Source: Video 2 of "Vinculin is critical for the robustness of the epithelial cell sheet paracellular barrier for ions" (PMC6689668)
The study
The authors removed vinculin, an adaptor protein linked to the actin cytoskeleton at cell-cell adherens junctions, from mouse mammary epithelial cells (Eph4) using CRISPR-Cas9. They study confluent sheets of these cells to test what vinculin does for tight junctions and for the barrier between neighbouring cells.

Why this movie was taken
It is the live-imaging record of vinculin knockout cells; a companion movie shows wild-type cells. The cells stably express occludin tagged with Venus (shown in white/grey), which marks the tight junctions and so outlines the cell borders. No drug treatment is mentioned. Single panel. Each frame is a maximum projection of 8-12 confocal planes 1 µm apart, taken with a spinning disk super-resolution microscope at 37°C. Frames are 30 min apart (the caption's "for 30 min" appears to mean this interval); the printed clock, in hours:minutes, runs from 00:00 to 11:30. Scale bar 10 µm.

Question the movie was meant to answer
How do the tight junctions and cell borders look and behave over time in a confluent sheet of cells without vinculin?

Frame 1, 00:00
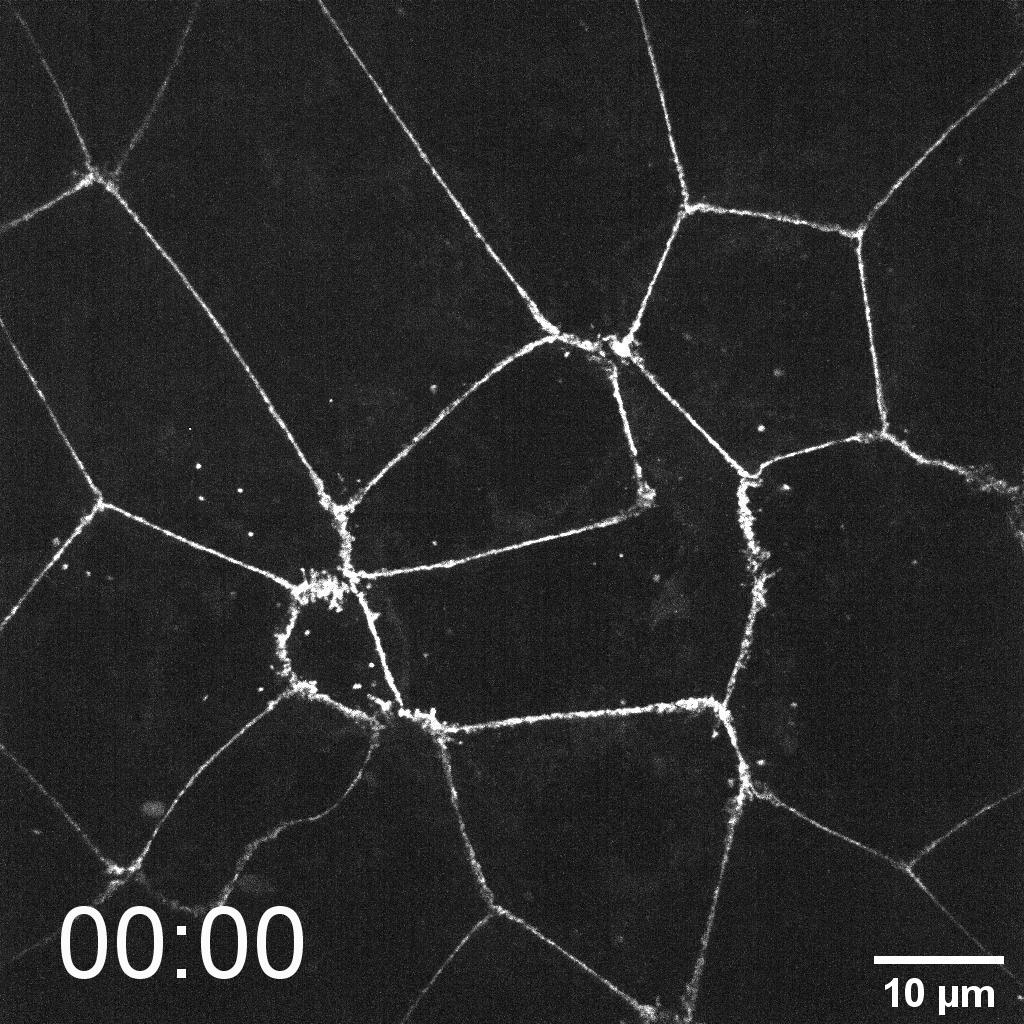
These are Eph4 mammary epithelial cells in a confluent sheet, each sealed to its neighbours by an apical belt of tight junctions. Claudin-based strands form the seal, occludin lies within them, and ZO proteins tie them to actin. Just below, cadherin-catenin adherens junctions carry actomyosin tension. In other work, stretched α-catenin recruits vinculin, which reinforces the actin link (PMC4843013). Without vinculin, the question is whether the seals stay continuous while the cells pull on one another.

At the start the sheet still holds together: occludin-Venus outlines polygonal cells, and many long borders are thin and straight, suggesting that tension is still transmitted. The junctions are uneven, however. Around one small cell, and along several short borders and corners, occludin is thick and frayed, with fine spikes perpendicular to the border. These could be membrane folds or junction strands pulled out by poorly anchored actin. In alveolar cells, similar actin-associated tight-junction spikes are sites of vesicle budding and fusion and accompany leak (PMC4962485). Occludin appears interrupted at one corner near the small cell, and a neighbouring border bends sharply at a bright point with no third border visible. These may be weak points, but one projected frame cannot show whether the barrier leaks. The companion wild-type sheet starts with visibly smoother borders, which fits an effect of vinculin loss, though one field of each cannot settle it.

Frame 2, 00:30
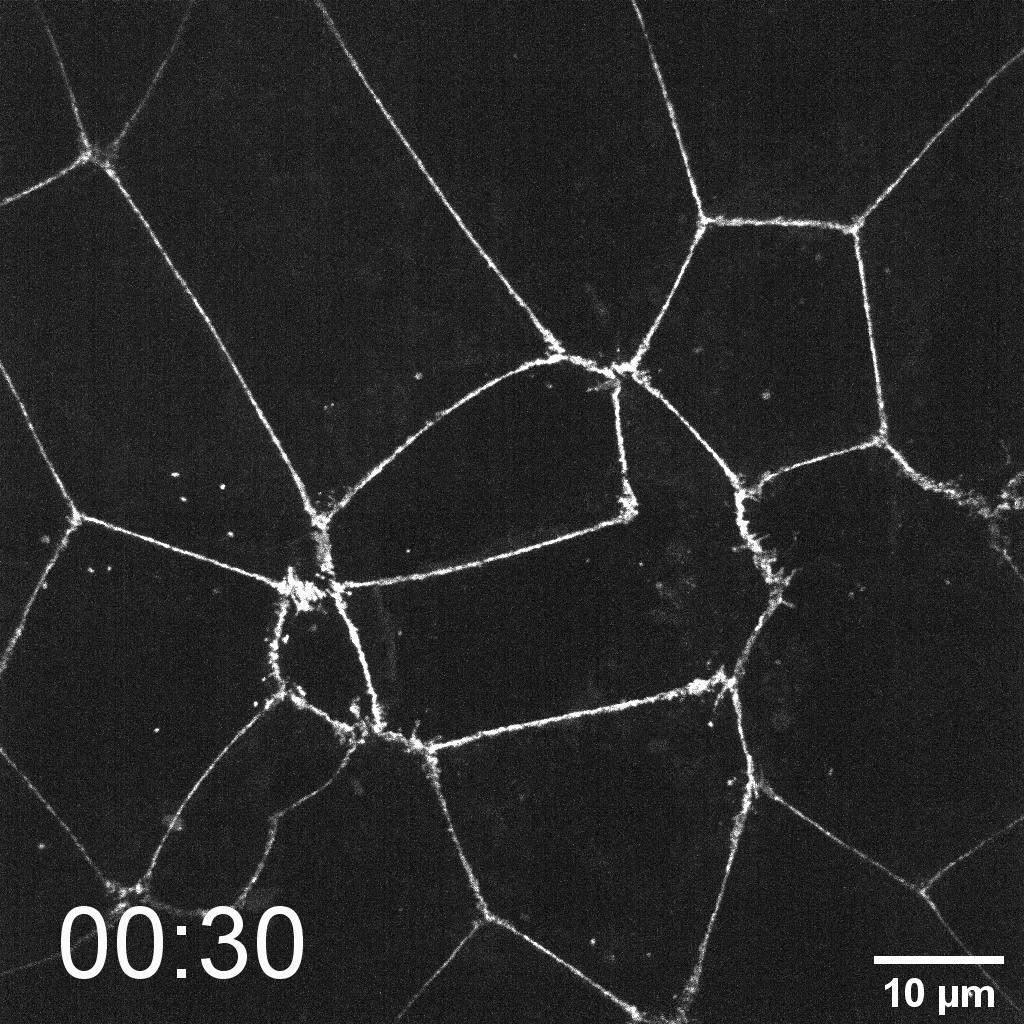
The cells are reshaping their shared borders while the sheet holds together, so the junctions remain mobile and load-bearing without vinculin. The clearest change is on the far side of the large central cell: its frayed border has shortened end to end, from roughly 18 to 14.5 µm, and now kinks outward, with longer occludin spikes at the bend. As the corner below moved in, the two borders joining it lengthened and stayed straight. Probably actomyosin is shortening the frayed border faster than membrane and junction strands can be removed, so the excess folds; local pulling on the strands could also produce the spikes.

The sharp bend without a third border persists and now carries a broader occludin tuft. Its straight arms suggest a steady, localized pull, so it looks like a stable anchored point rather than a failing one. At the small cell's interrupted corner, occludin fragments lie closer together, though I cannot tell whether the seal is continuous.

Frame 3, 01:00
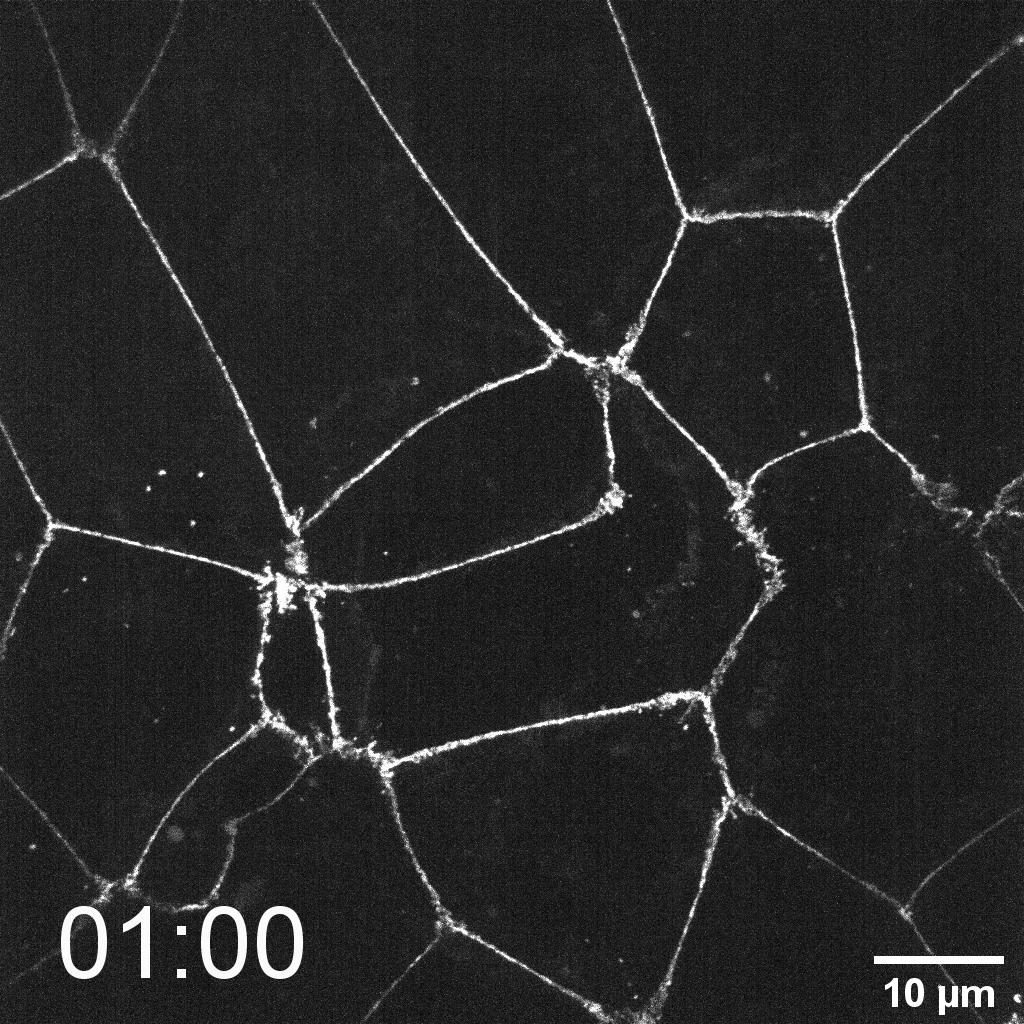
The sheet is redistributing strain among its cells. The small cell has become longer and narrower: its two long sides grew from about 8 to 10.5 µm and from 11.5 to 12.5 µm while its base narrowed, probably because neighbours pull that base away. The arched border above the unusual bend is flatter and longer between corners, as if slack is being drawn out.

The central cell's frayed border has stopped shortening. One arm is longer and straighter, and the spikes at its kink are shorter, which fits excess membrane being pulled flat and weakens my picture of sustained contraction. At the unusual bend, one arm now curves into a denser occludin tuft, so the pull there is less clearly steady than I suggested. A broad occludin patch has also appeared where its other arm meets the corner above, perhaps folded or tilted junction membrane. Far to the side, another frayed border looks more fragmented near its corner, but a leak cannot be inferred.

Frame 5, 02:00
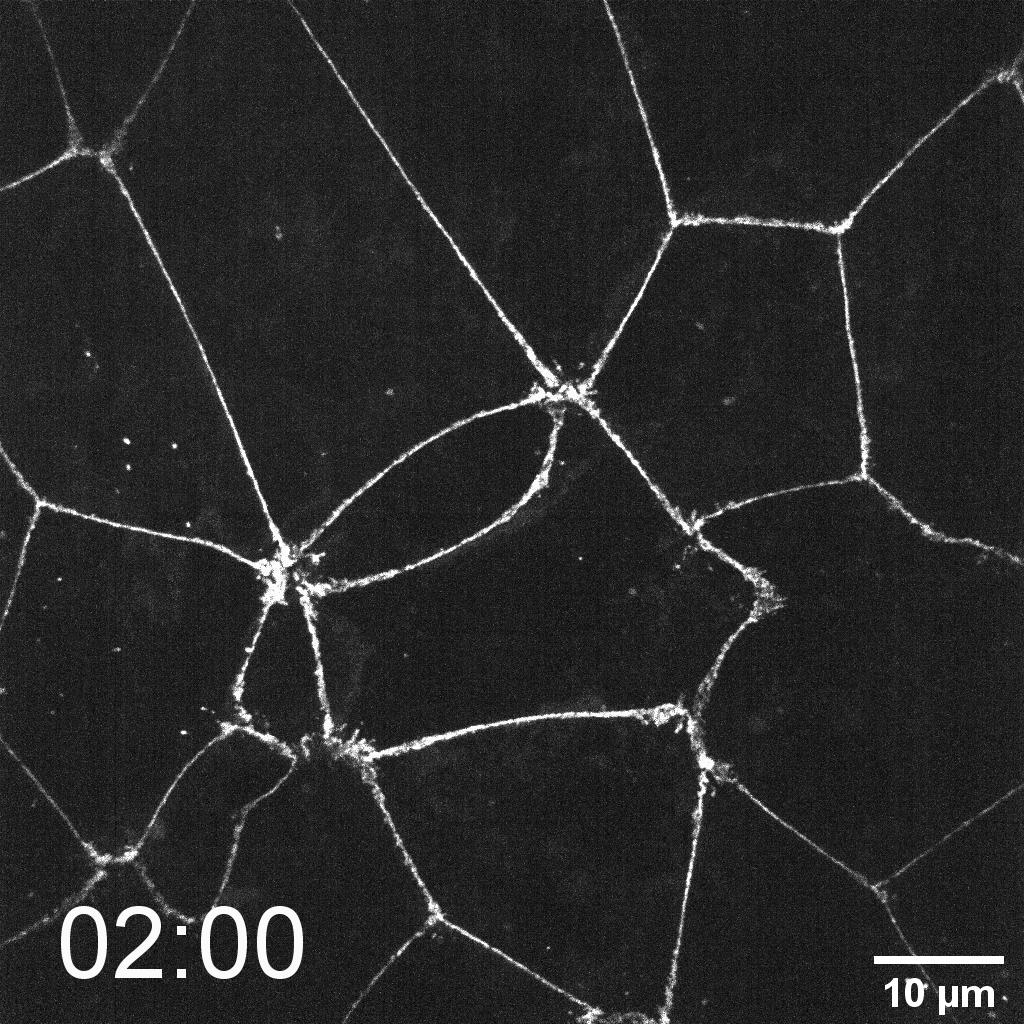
The cell beside the large central one is losing apical area, roughly 260 to 145 µm², all of it after 01:00, as its end borders shorten and its long borders bow outward into a lens. The neighbour above, beyond the central cell's upper far corner, expanded at the same time by about a third, from roughly 275 to 365 µm², while the central cell between them shifted but kept its area. Area is thus being passed across the sheet. Actomyosin tightening around the lens cell's perimeter, pulling by the expanding side, or early extrusion could explain this. A mainly medial apical contraction fits less well, since it should pull the borders inward. Fluorescent borders alone cannot distinguish apical shrinkage from volume loss.

The sharp bend has released: its occludin tuft thinned along the border by 01:30, and the bend is now a smooth arc. That corrects my idea of a stable anchor; it was a transient pull or fold.

Elsewhere, a short border at the central cell's lower far corner halved, from about 8 to 4 µm, mostly after 01:30, while the long border beside it went from straight to bowed. The far-side kink sharpened into a broad occludin fan, again fitting local pulling or folding. Occludin stays ragged where shrinking borders converge, but no lasting separation of cells is visible.

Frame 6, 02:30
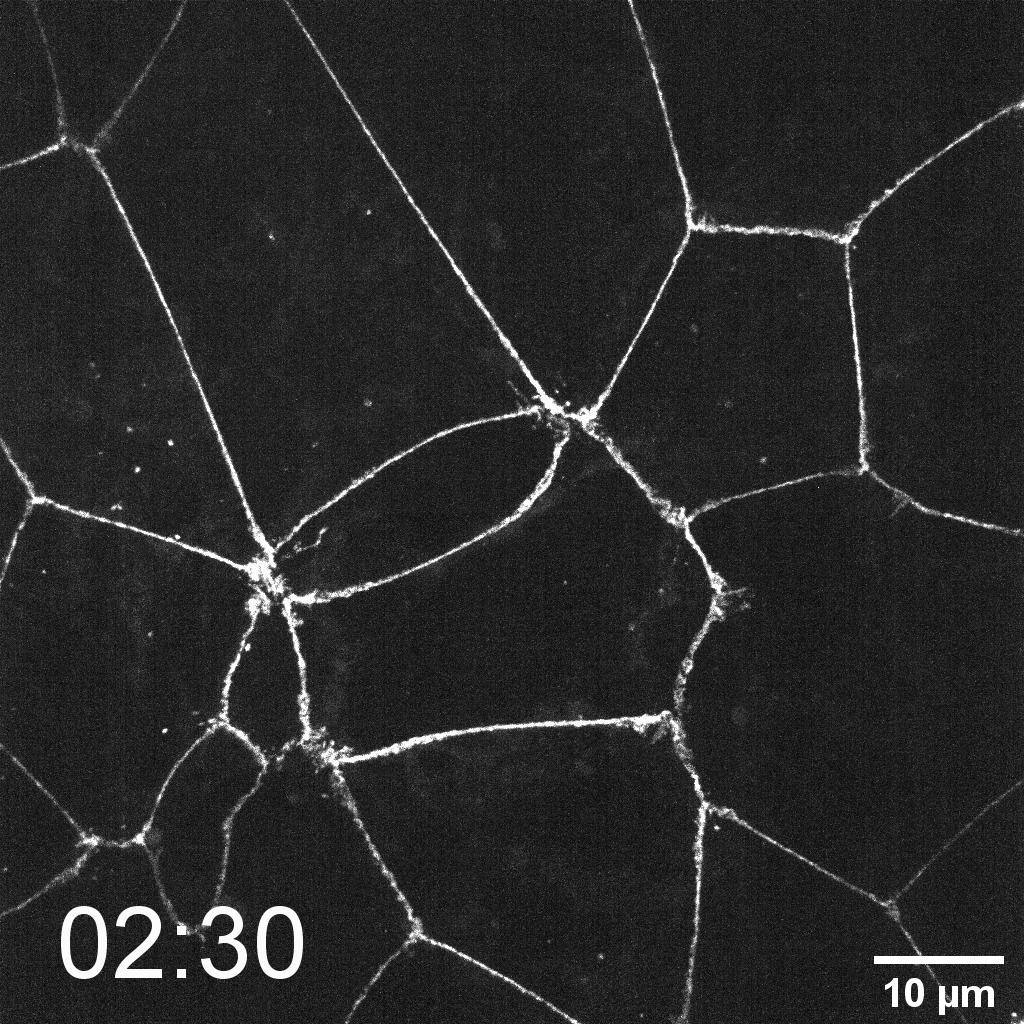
The sheet is relaxing some of its earlier deformations, so contraction here looks episodic and partly reversible rather than a steady slide toward collapse. The lens-shaped cell has stopped shrinking and regained about 15% of apical area since 02:00, which weakens early extrusion without excluding it. The short border at the central cell's lower far corner has lengthened from about 4 to 7 µm, undoing most of its contraction.

The central cell's far-side kink has moved about 2.5–3 µm inward relative to its two corners. Its occludin spikes still point outward into the neighbour, as though membrane or junction strands trail behind when the outward pull eases.

At the lens cell's end beside the small cell, an occludin thread of 3–4 µm now reaches over its apical area, probably a pulled-out membrane fold or strand; internalized membrane is another possibility. Occludin also remains fragmented at the small cell's interrupted corner, so the sheet recovers its shape without fully smoothing its junctions.

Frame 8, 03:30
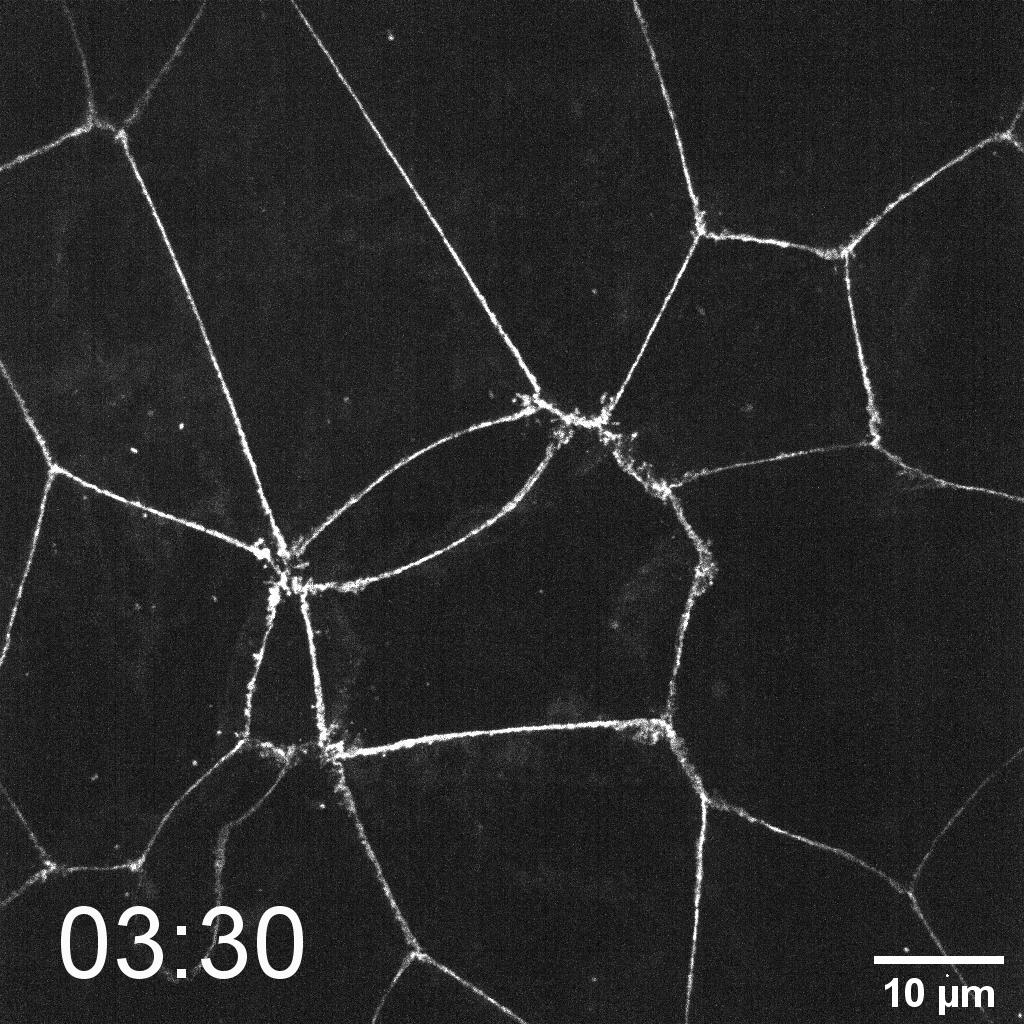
The sheet is trading length between neighbouring borders, so contraction is shifting around a linked network. The central cell's far-side border has stretched back from about 15 to 18 µm end to end, near its starting length. Meanwhile, the border beyond its upper corner shortened steadily from about 10.5 to 7 µm, and occludin there became broader and rougher. The neighbour above, which owns that border's other side, gave back its earlier gain, from roughly 340 to 280 µm², so its expansion was also a reversible pulse. On the stretched border, the kink remains but its outward spikes have shrunk to a compact tuft. That pairing supports folding of excess junction membrane where borders shorten, flattened when they are pulled out; weak actin anchoring could add to the fraying.

The small cell also lengthened by about 2 µm, while a short border at its base contracted and blurred. Its interrupted corner still has weak, patchy occludin. The lens cell's thread was gone by 03:00, so it was transient; retraction or internalization would fit. The lens cell lost the area it had regained and is now slightly smaller than at 02:00, so it too is fluctuating; extrusion remains unsupported.

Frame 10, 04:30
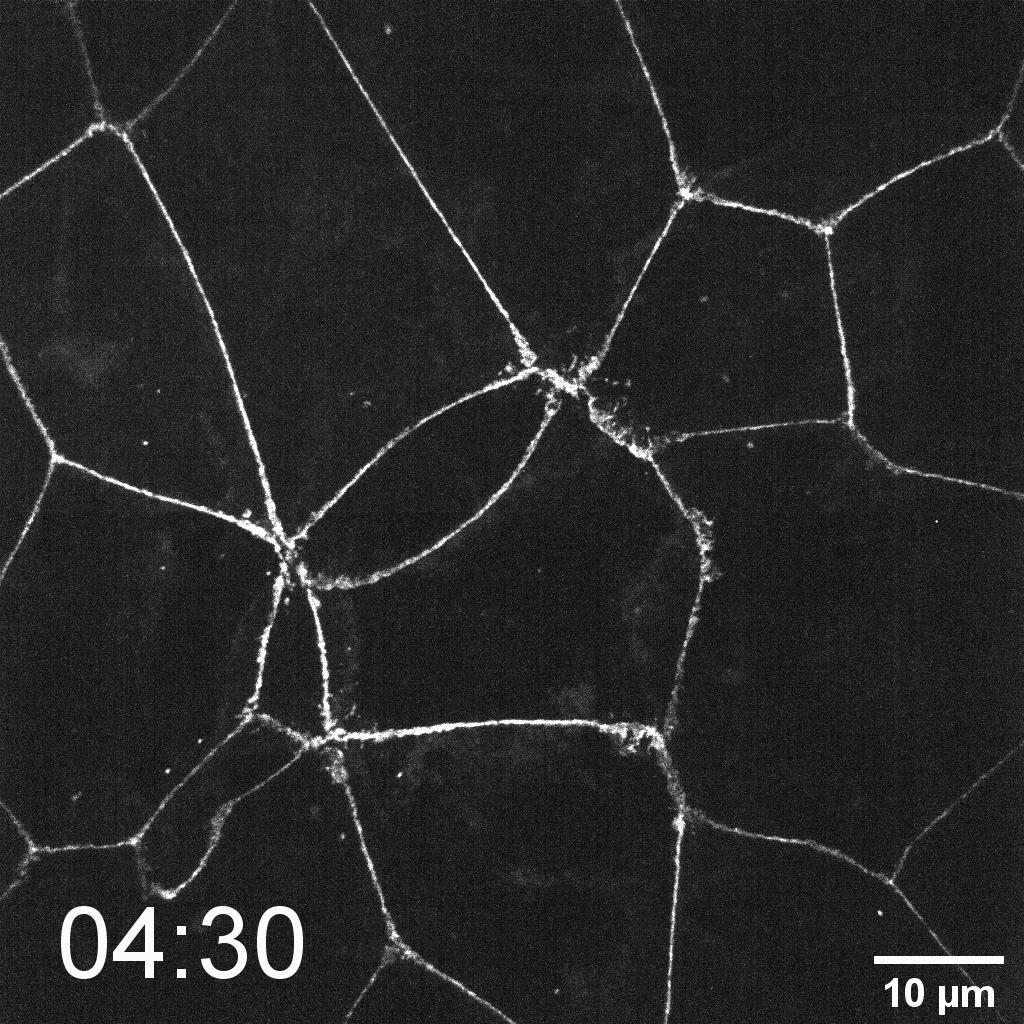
The sheet keeps remodelling unevenly. The central cell's far-side border stretched further, from about 18 to 21.5 µm, and carries less occludin per length as it thins, yet the tuft at its kink spread into a row of short outward spikes. The roughened border beyond its upper corner grew a comb of spikes into the neighbour with little change in length. This qualifies my last note: fraying accompanies short borders, but it can keep growing for an hour after shortening stops. Sideways pulling by the neighbour's actin on poorly anchored strands is now at least as likely at these sites.

The narrow cell below the small cell is drawing in its far end, mostly after 04:00, losing roughly 3 µm of length; apical contraction probably drives this. Its upper corner moved toward the small cell's interrupted corner, where occludin now forms a more continuous line, so that weak spot may be mending. A long border beyond the lens cell went from straight to bowed, suggesting lower line tension or unequal pressure. The lens cell recovered to about 155 µm², so extrusion remains unsupported.

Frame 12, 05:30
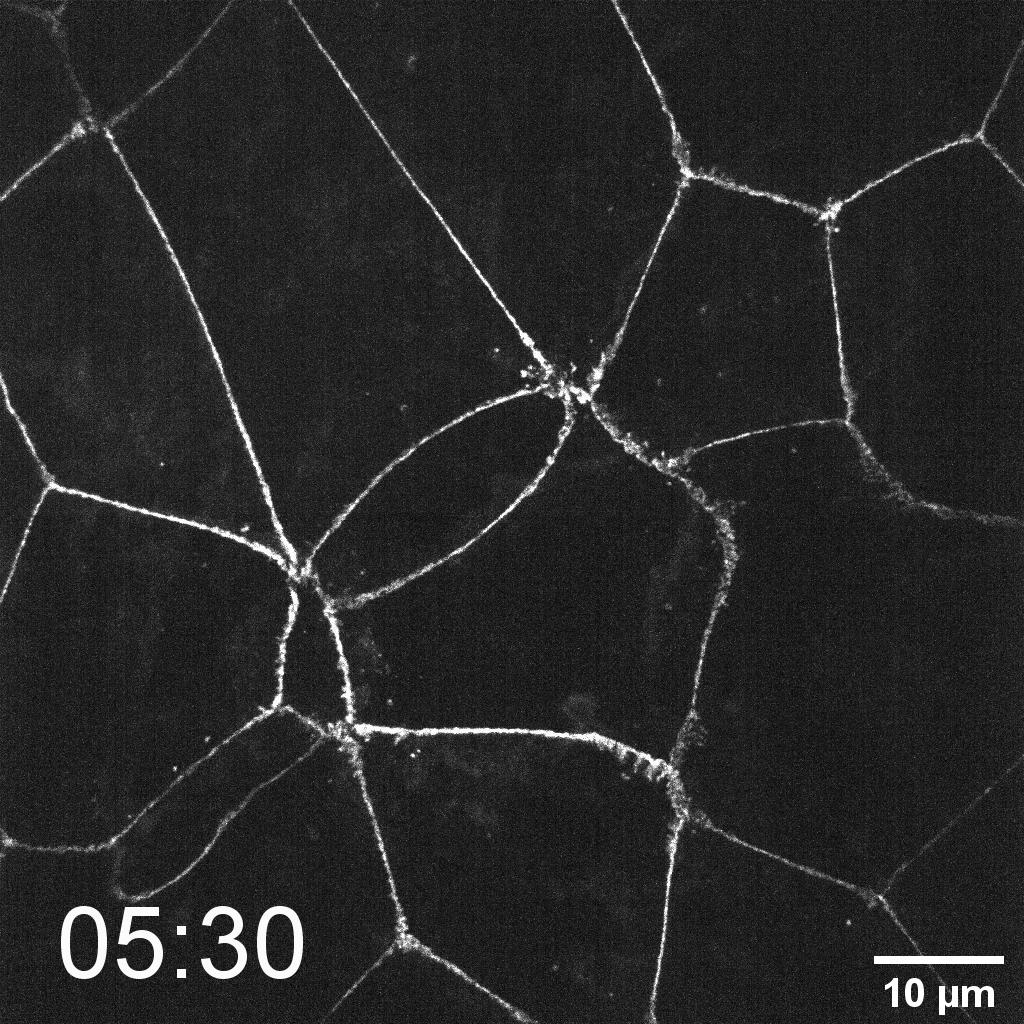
Contraction here comes in repeated, reversible pulses, and several cells that deformed earlier are recovering. The narrow cell has re-extended by about 3 µm and its dented side has smoothed, so its drawing-in was temporary. The small cell has shortened by about 2–3 µm, undoing its earlier elongation; its outer side buckled at 05:00, then straightened. Its apical area, near 50–55 µm² until now, has dipped to about 45 µm².

The crowded corner where the small cell meets the lens cell has loosened enough to show a dim border about 3 µm long between them. At 00:00 both faced the cell beyond that corner across frayed borders, which have since collapsed, so a neighbour exchange has taken place here.

The short border at the central cell's lower far corner has contracted again, from about 6 to 3–4 µm, mostly after 05:00. The adjoining lower border now bends toward that corner, with a comb of occludin spikes pointing into the cell below. Local sideways pulling by weakly anchored actin fits, but so does membrane bunching beside a shrinking border. On the roughened border above, the spikes shortened as it lengthened from about 6.5 to 8 µm, so folding stays in play.

At the lens cell's end away from the small cell, occludin has scattered into points as borders crowd together; no gap is evident.

